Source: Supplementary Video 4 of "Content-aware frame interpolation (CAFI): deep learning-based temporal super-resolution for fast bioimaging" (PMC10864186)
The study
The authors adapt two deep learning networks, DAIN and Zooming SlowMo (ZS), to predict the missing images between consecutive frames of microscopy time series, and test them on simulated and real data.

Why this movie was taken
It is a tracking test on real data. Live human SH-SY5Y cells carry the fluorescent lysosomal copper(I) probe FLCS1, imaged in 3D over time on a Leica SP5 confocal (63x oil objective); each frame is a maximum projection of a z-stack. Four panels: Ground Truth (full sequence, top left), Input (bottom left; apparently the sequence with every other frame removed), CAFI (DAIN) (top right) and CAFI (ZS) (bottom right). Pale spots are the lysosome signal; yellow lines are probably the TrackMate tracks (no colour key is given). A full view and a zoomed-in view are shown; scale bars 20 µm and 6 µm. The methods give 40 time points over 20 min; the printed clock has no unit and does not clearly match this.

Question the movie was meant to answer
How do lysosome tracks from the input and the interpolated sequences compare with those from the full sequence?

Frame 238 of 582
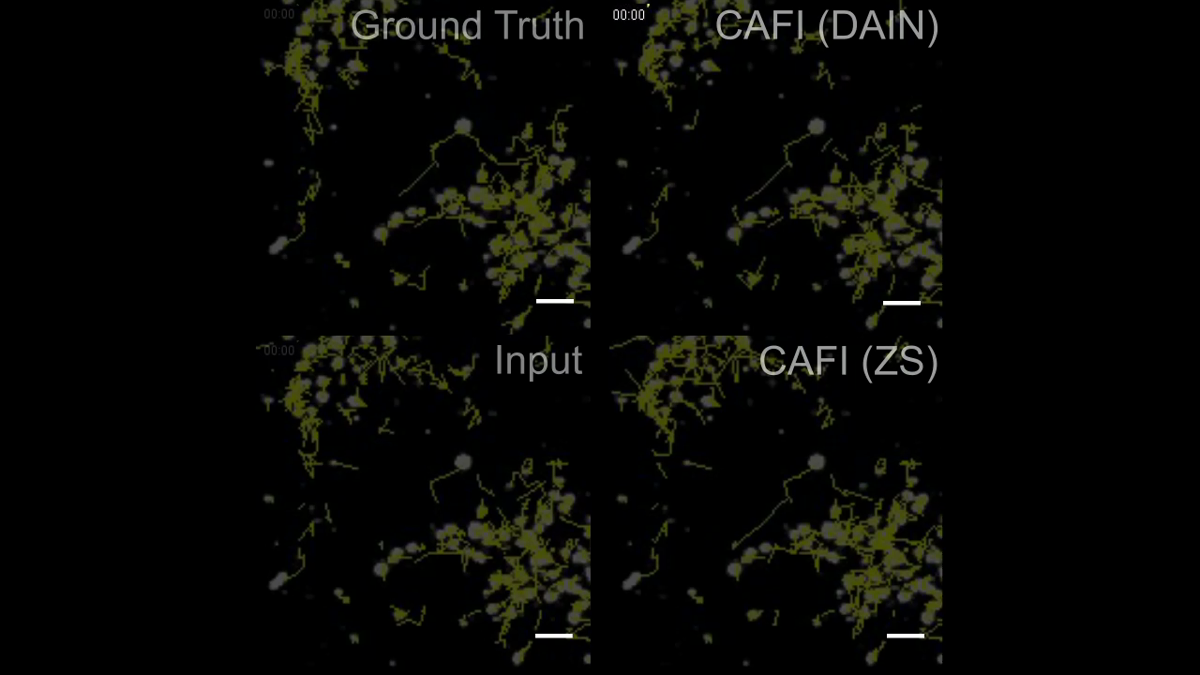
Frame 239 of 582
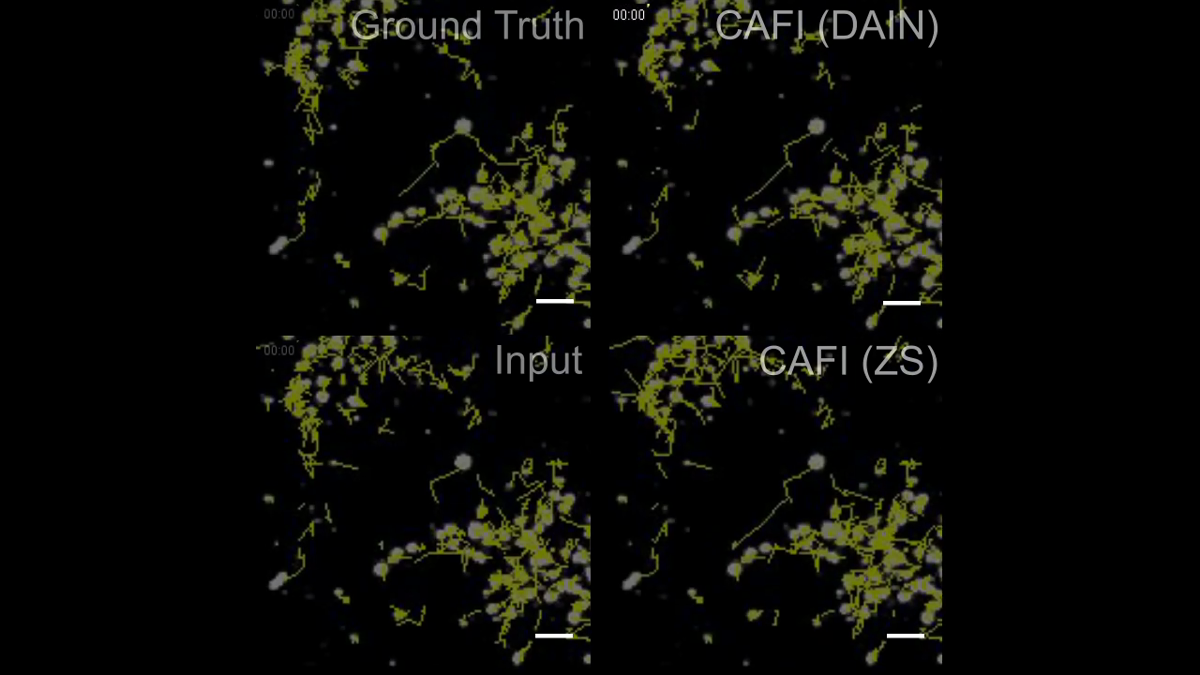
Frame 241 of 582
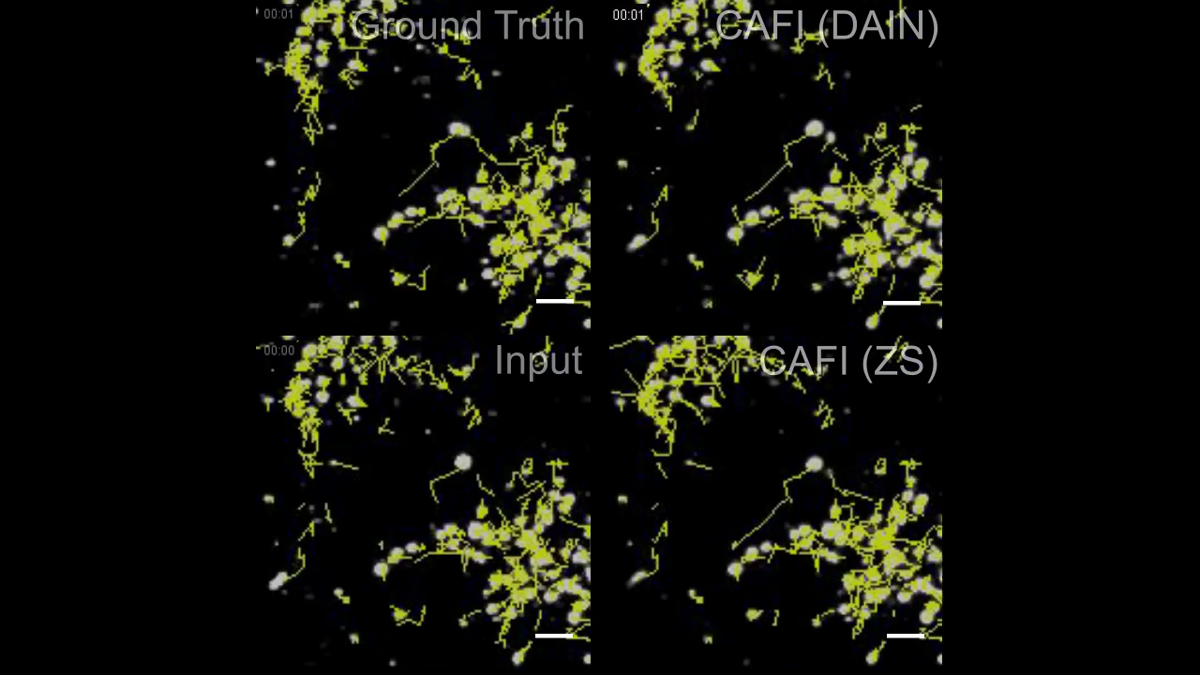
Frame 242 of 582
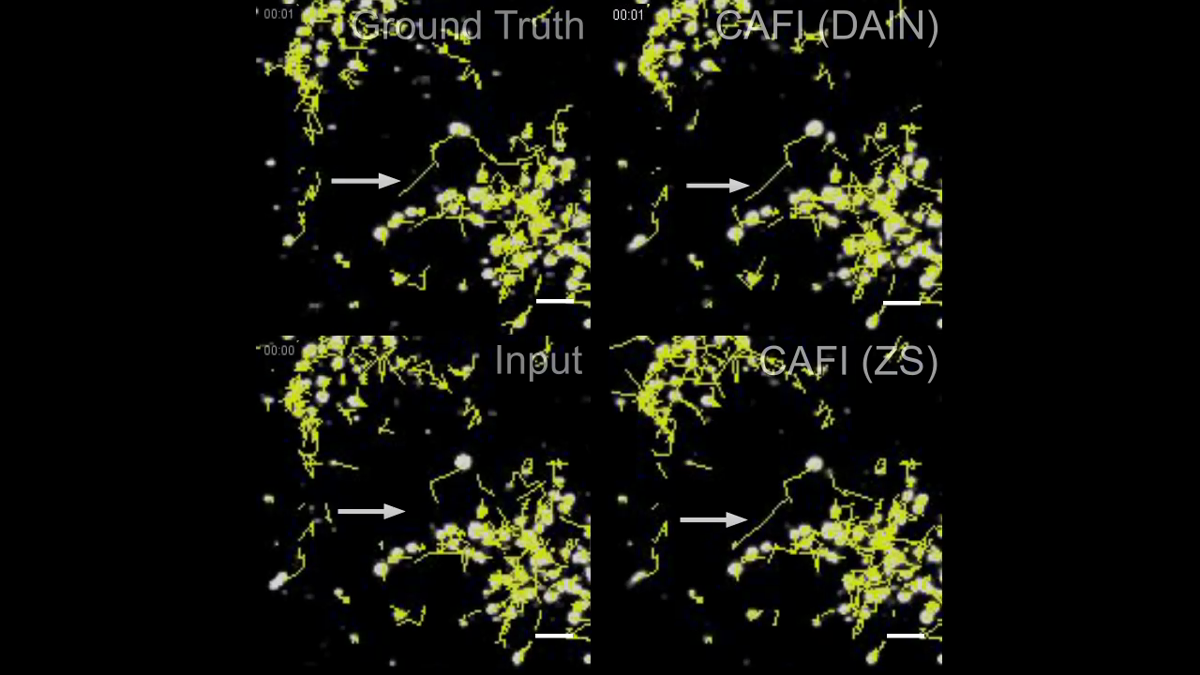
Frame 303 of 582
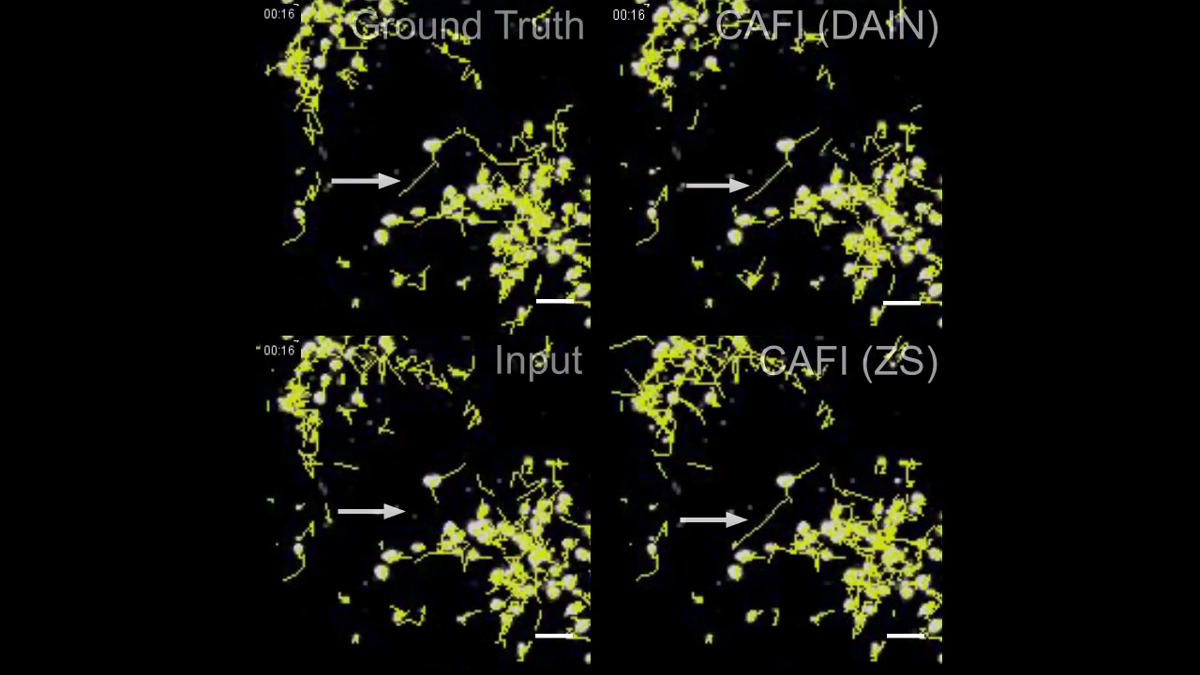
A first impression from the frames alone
One large lysosomal body resolves into two unequal lysosomes that leave in opposite directions. Seen: one large round body at 00:00, two touching lobes at 00:01, then a smaller body on the arm toward the cluster and a larger one on the outward arm (frames 253-281). Inference: this is either fission with opposite sorting of the products or the parting of two overlapping organelles. Known from other work: lysosomes can tubulate or divide, and opposing motors can act on one organelle. Unequal products with opposite fates would be notable, but the maximum projection hides any difference in depth.

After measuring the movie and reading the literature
One lysosome spot becomes two unequal spots
In one event, a single round lysosome spot becomes a larger and a smaller spot that drift apart within about a minute, but flattened, overexposed images cannot show whether one organelle split or two overlapping organelles slid apart.

The tests that would settle this cannot be run on the movie: the z-stacks, unclipped fluorescence, a membrane marker and any earlier frame are absent. What follows concerns one event in one close-up.

Lysosomes meet, part, fuse and divide, so one spot becoming two may be division or the end of an overlap. The visible change is real. At the first time point the Input panel shows one round body, 2.8 x 2.7 µm. One step later, about 30 s by the Methods, Ground Truth shows a two-lobed body 3.8 µm long. At the next step both acquired panels (2 of 2) show two bodies, about 2.9 x 2.2 and 2.1 x 1.8 µm. Their centres part from 3.2 to 8.8 µm. Interpolation did not make this.

The fates are less clean. The smaller body goes toward the cluster. The larger moves a few micrometres, stalls, then slides down the arm and stops near the tip of the same beaded row.

Is it division? My first argument for a stacked pair was that the two later outlines, overlaid, reproduce the first at IoU 0.91. The control removed most of its force: overlaying two bodies also improves the fit to the large body alone at 11 of 11 later times, by up to 0.074 against 0.087, and a single disc fits the first outline better still, 0.963. A pair would have to lie almost concentrically. Size does not decide either. Without blur correction, product volume matches the parent while outline area rises 28-46%; with 0.9 µm of blur, surface area is nearly conserved and volume falls to 0.75, as a dividing sphere would show. That blur is possible, not established. The parent exceeds the large product by 2.4 SD in Input but only 1.7 SD in Ground Truth.

Overlap stays likely because depth is collapsed and contacts are common: in the 1 s movie touching bodies part and rejoin, with merges nearly as frequent as splits; bodies also come together in this movie's other close-up. I put overlap at 0.48 and fission at 0.45. Mechanism and motor sorting are untested.

The paper displays this body in Fig. 5c for tracking, and the passages read do not discuss a split. Lysosome fission has been filmed with a membrane marker (PMC11245118). Only a link of daughter size to direction would be new, and one ambiguous event cannot carry it.

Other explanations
Fission into unequal daughters, about 0.45. For: near-perfect disc at t0, elongated two-lobed t1, spheroid volume ratio products/parent 0.99-1.18 by threshold; parent area 2.4 SD above the large product's Input series (185±11, max 203). Surface ratio is 1.30 uncorrected, 1.17 at 0.5 µm blur, 1.03 at 0.9 µm, with volume 0.75 there: a dividing sphere with fixed membrane would lose volume that way. Small spots measure 1.26 µm median width (n=425 spot detections, repeated over time and including real size), so 0.9 µm blur is possible but not established. Against: uncorrected outline area rises 28-46%; in GT the parent is only 1.7 SD above the large-body series (191±12, max 226); no neck or tubule seen; 1 event, no earlier frame.

Kiss-and-run or tethered pair that lets go: about 0.06; not distinguishable.

Interpolation, track, fade or splice artefact: about 0.01; rejected, as it is in acquired frames of 2 of 2 panels.

Opposite active sorting: untested, no microtubules or motors imaged. Initial parting is seen, but the large body stalls and ends by the same row's tip.

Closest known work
Nearest: PMC11245118 (opened, passages), INF2 preprint: time-lapse of LAMP1-labelled lysosomes dividing into daughter organelles with ER-associated actin at the site, and fission rates scored. Same: one lysosome giving two. Differs: membrane marker, demonstrated fission; the passages read do not tie daughter size to direction. Left as new: only a possible link of daughter size to initial direction, from 1 unproven event.
PMC8610251 (opened, passages): lysosomes undergo repeated fusion-fission, kiss-and-run, and fission by vesiculation, tubulation and splitting; RAW and RPE cells.
PMC11188082 (opened, passages): JIP4 and RILPL1 as opposing motor adaptors on tubules of damaged lysosomes; no tubule seen here.
PMC3908945 (opened, passages): lysosome transport versus diameter; not fission.
PMC6972631 (opened, passages): review of size control by fusion and fission.
PMC9452499 (not opened, abstract): bidirectional lysosome transport by ARL8 effectors.

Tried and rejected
Summed-intensity conservation: not possible, display clipped. Two-body overlay as support for overlap: I used it in my first draft and withdrew it after the control fits and single-disc fit in a check. Surface-area excess as an objection to fission: weakened by the blur range. Track continuity as ancestry: rejected. GT tracking of the large body from t31 locked onto the white arrowhead and was excluded (a check against). Frame 241, labelled t0 in checks, is t1; the clean t0 is Input frame 243. Video 8 split/merge counts use a fixed threshold in a bleaching, partly clipped movie and include dim mottled bodies: a rough base rate of component changes, not a fission rate. No frames before t0 were found in the movie.

